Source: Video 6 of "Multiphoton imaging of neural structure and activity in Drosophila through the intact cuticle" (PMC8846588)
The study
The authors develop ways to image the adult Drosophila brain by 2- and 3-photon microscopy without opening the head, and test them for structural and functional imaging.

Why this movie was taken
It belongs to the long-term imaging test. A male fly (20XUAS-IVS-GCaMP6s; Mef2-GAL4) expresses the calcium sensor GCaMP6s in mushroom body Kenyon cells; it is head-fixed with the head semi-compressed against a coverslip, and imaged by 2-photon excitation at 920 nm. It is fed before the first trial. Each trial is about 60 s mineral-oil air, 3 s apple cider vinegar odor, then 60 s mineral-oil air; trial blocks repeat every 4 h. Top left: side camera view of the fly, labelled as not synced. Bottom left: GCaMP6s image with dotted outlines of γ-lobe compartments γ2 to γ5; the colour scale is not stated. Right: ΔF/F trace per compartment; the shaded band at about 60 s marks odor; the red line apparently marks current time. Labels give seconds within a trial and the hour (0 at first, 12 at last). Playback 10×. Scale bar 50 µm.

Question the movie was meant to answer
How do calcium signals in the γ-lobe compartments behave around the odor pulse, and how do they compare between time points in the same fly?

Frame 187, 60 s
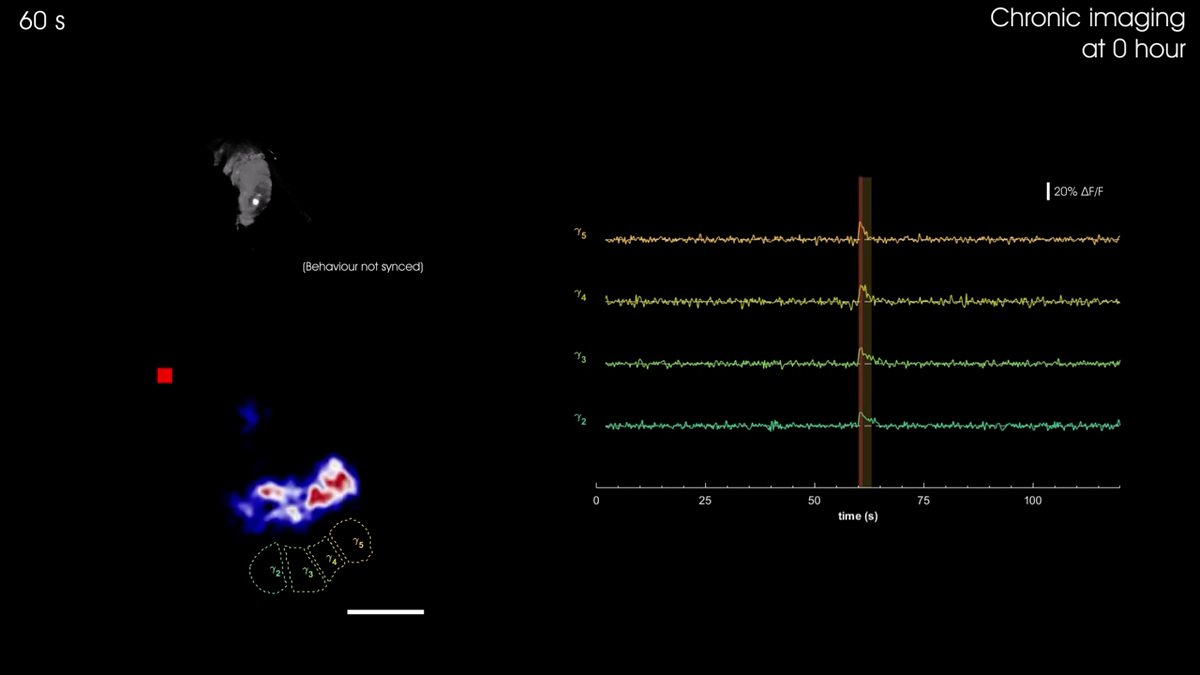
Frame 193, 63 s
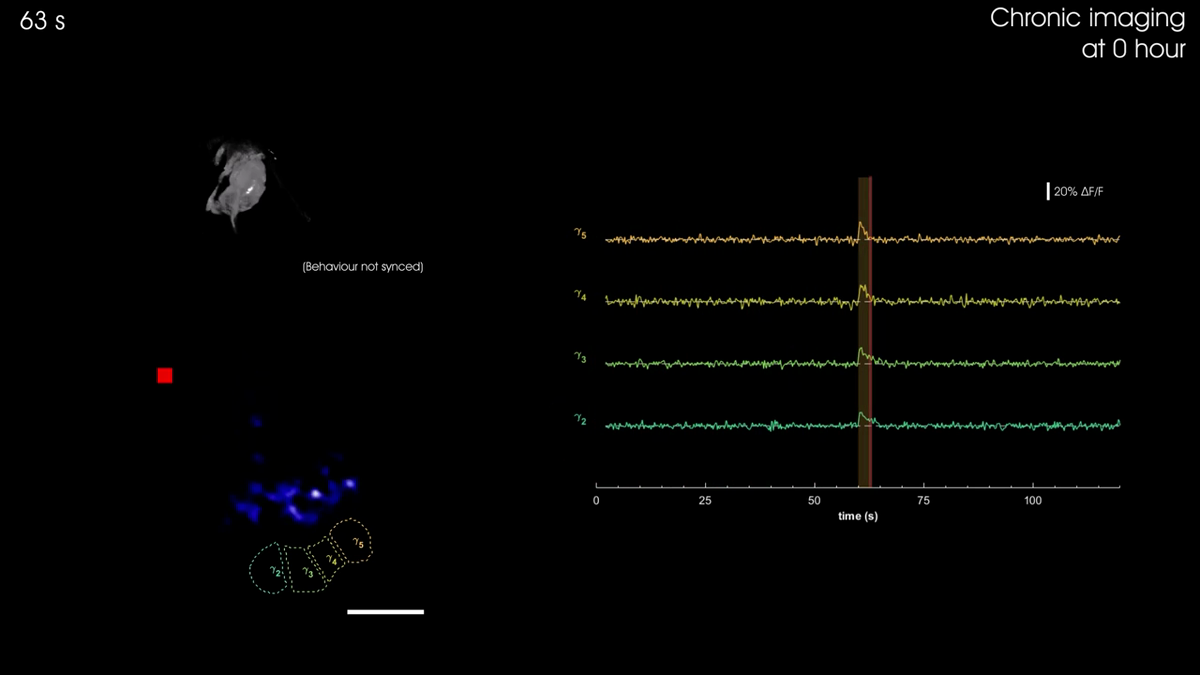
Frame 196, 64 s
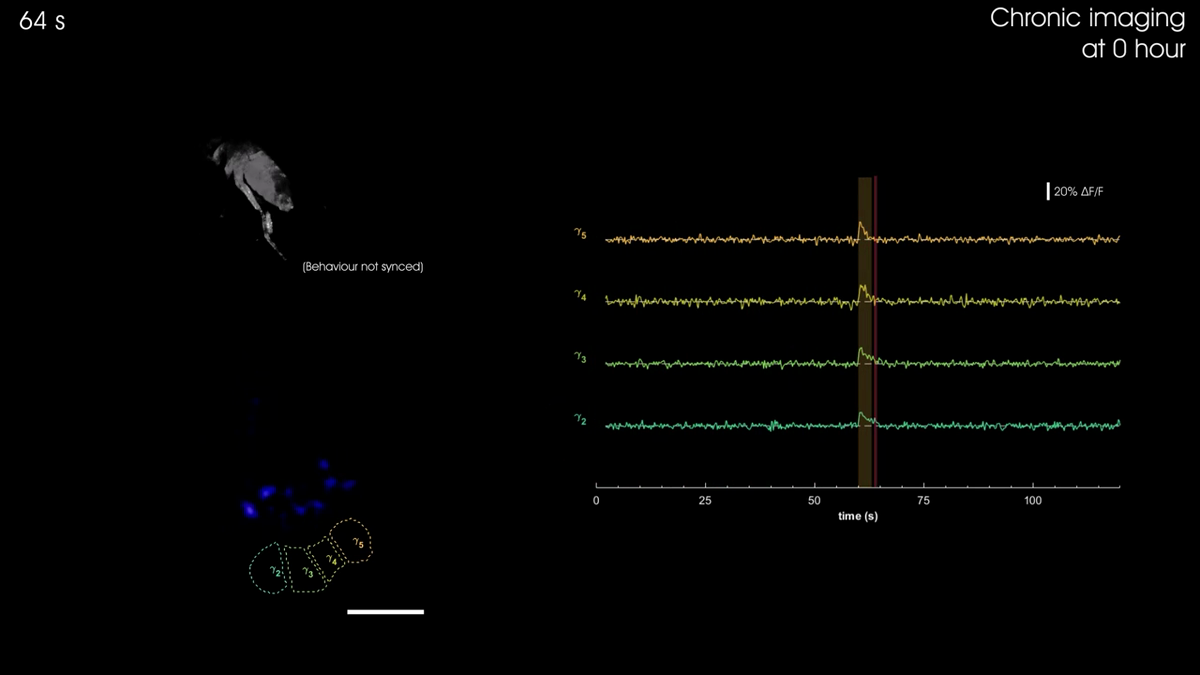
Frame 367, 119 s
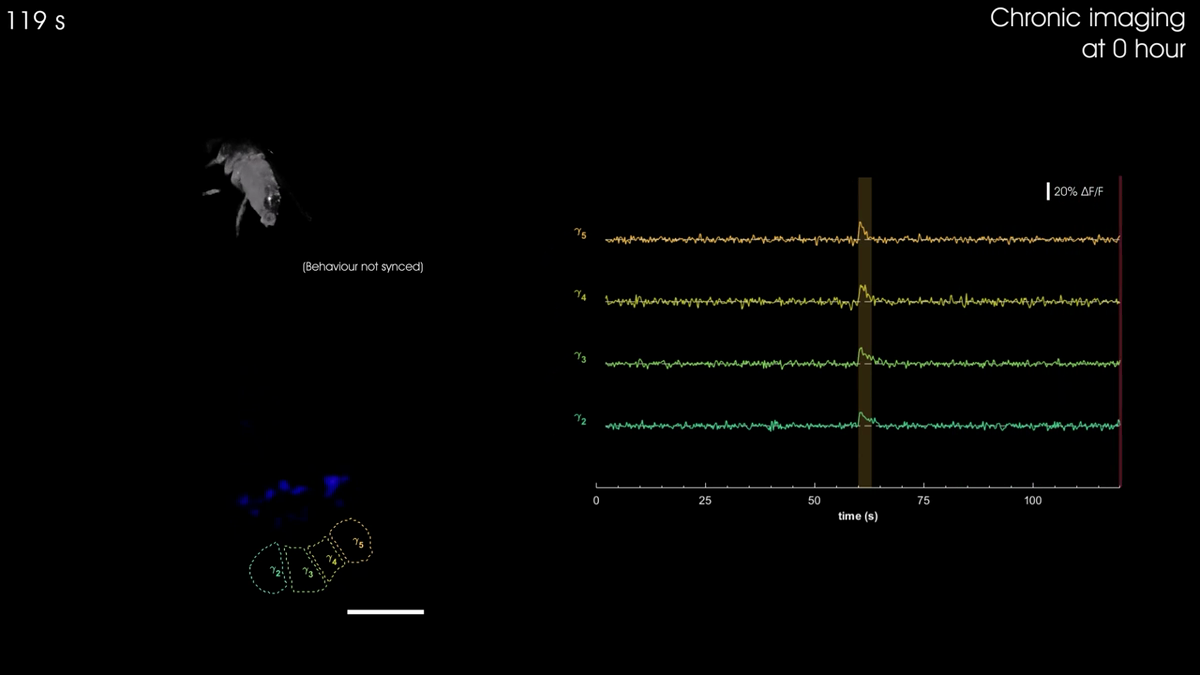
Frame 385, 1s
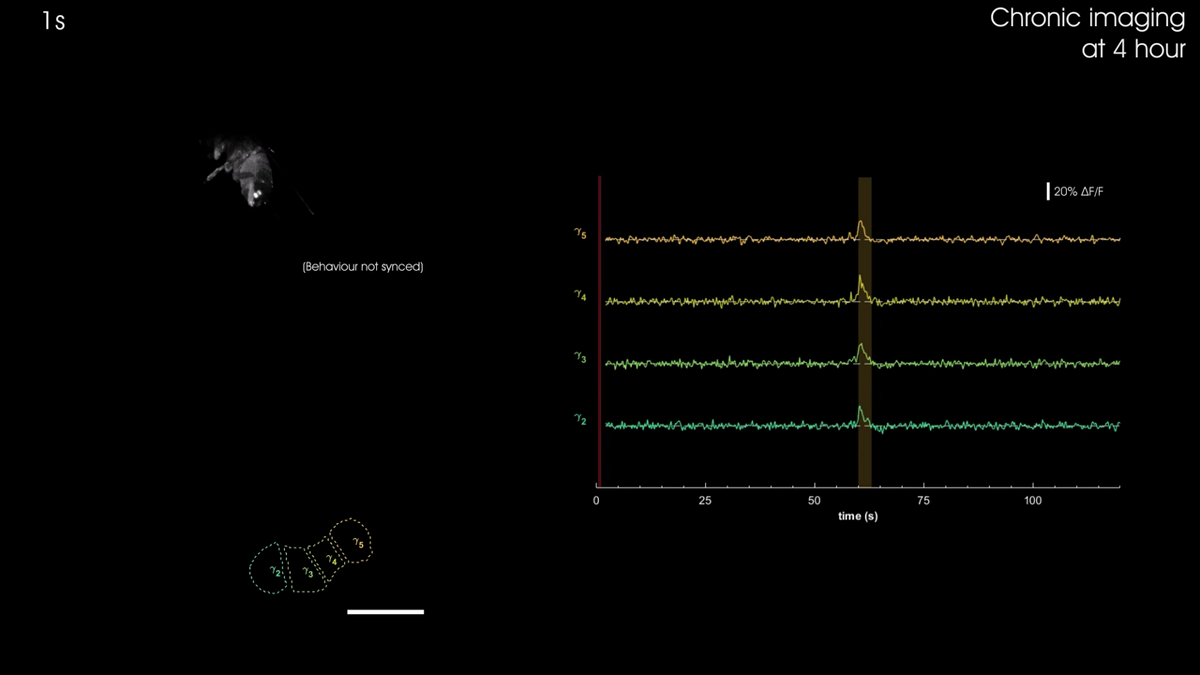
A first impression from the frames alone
Γ5 calcium falls ahead of γ3 and γ4 in every trial. Seen: γ5 reaches half its peak earlier than γ3 and γ4, by roughly 0.5 s at 0 h and up to about 0.8 s at 12 h, with the same order at 4 and 8 h. At 12 h the far end of γ5 is dark at 63 s while γ4 still holds bright spots. Known: the same γ axons run through all compartments, so spikes alone should not create different time courses. Inference: local inhibition, dopaminergic modulation, or different calcium buffering and clearance along one axon. Depth or labelling should mainly scale a response rather than shift its decay.

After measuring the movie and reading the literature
Odor-evoked calcium fades sooner at the γ-lobe tip
In four of four trials from one fly, the calcium response to a vinegar puff faded a few tenths of a second sooner in the end compartment (γ5) of the memory center's γ lobe than in its neighbors γ3 and γ4, but data from other flies agree only in part and the cause is untested.

γ Kenyon cell axons run through γ2 to γ5 in turn, so different calcium time courses in one lobe could reveal local control. The first reader saw γ5 lose its odor response before γ3 and γ4 in all four trials.

No test of cause can be run on this movie: there is no reference dye, no manipulation, no γ-only labelling and no raw fluorescence. What can be checked is the timing, in one fly.

There the observation holds in 4 of 4 trials. γ5 goes from half-rise to half-fall in 1.3-1.5 s, against 1.7-2.0 s in γ4 and 1.8-2.2 s in γ3. Single half-times are noisy, but the order is the same at five thresholds, and after scaling to peak the γ3 and γ4 traces exceed γ5 over 61-63 s by 3.3-7.8 times baseline noise.

Several measurements narrow it. At 8 h the half-fall gap nearly vanishes when measured from the post-odor level. γ2 falls as early as γ5 in three of four trials, so γ5 is not special along the lobe. The gap does not grow steadily. The heat map cannot time it.

Other flies agree only in part. In the one other suitable movie γ4 and γ5 are indistinguishable. In the three-fly averages, read by eye, γ5 precedes γ4 at 3 of 4 time points but precedes γ3 at only 2 of 4. A second rig with a fixed baseline shows γ5 reaching half first under 2P, but with a long tail, and under 3P γ3 is not clearly later.

The rolling baseline would, in simulation, compress such differences rather than create them, but it makes the post-odor dip uninterpretable. Mixed β/β' signal and a γ5 region at a sharp image edge remain possible.

I accept the timing in this fly, give about 50% to a real γ5 shortening there, and about 35% to its holding across flies. Inhibition, dopamine and calcium handling are all untested.

The paper plots these curves but tests only peak amplitude. Kenyon cell dynamics are already reported to differ across compartments, and APL inhibition to be local. What is left as new is one specific order in one fly. The decisive check is simple: the deposited Fig. 7 traces, fly by fly, with a fixed baseline.

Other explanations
1. Unequal mixed sources in the ROIs, about 20%. Missing test: γ-only driver. For: hand-drawn ROIs imaged through cuticle; Mef2-GAL4 is broad (established knowledge); β and β' Kenyon axons show their own off-responses. Against: nothing here separates it.

2. Baseline processing, about 12%. Missing test: raw fluorescence. F0 is a 4 s rolling average excluding odor samples. My simulation of two readings of that method: trailing window leaves half-fall unchanged; centred window pulls true half-falls of 1.40-2.51 s to 1.33-1.44 s, so it compresses rather than creates differences. Fixed-F0 Fig. 5G leans the same way. Unequal pre-odor ramps and post-odor dips could still contribute: the 8 h gap shrinks when the post-odor level is used.

3. ROI edge, motion or focus in γ5, about 12%. Missing test: reference channel. For: sharp image edge on the γ5 side; axial drift caused about half of chronic runs to fail. Against: same sign in trials 4 h apart.

4. Digitising error or noise, about 6%. Against: z 3.3-7.8 and all thresholds. For: single half-times are only 1-2 SD apart.

5. Amplitude alone: simple scaling is removed by normalisation; indicator nonlinearity is not.

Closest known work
Nearest, PMC5476701 (opened): Kenyon cell GCaMP3 imaging in γ1-γ5, β and β'; states that response dynamics and amplitudes differ between DANs and KCs and across compartments. Same: compartment-dependent calcium dynamics of naive odor responses. Differs: OK107 driver, opened head, other odors; the passages read do not say γ5 falls before γ3/γ4. What is left as new: only this specific order, in one fly, repeated in four trials over 12 h.
PMC7541083 (opened): APL inhibition of Kenyon axons is local; precedent for a mechanism, not for this timing.
PMC8956283 (opened): learning changes acetylcholine release differently along γ compartments; release plasticity, not naive calcium decay.
PMC10616905 (opened): γ4/γ5 Kenyon calcium and release after dopamine pairing; plasticity, not baseline kinetics.
PMC6641838, PMC5425253: seen in search results only.

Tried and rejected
First digitisation discarded: γ2 background failed and time axis offset by 5 s; redone in a check. Heat-map column sums rejected as a timing test (saturation, about 1 s spacing, approximate columns). Post-odor dip not read as biology (rolling baseline). A simple distal gradient rejected (γ2 often as early as γ5). A growing gap over 12 h rejected: gaps are not monotonic. Figure images were not available to Python. Searches gave no paper stating this order; the corpus is open-access only.

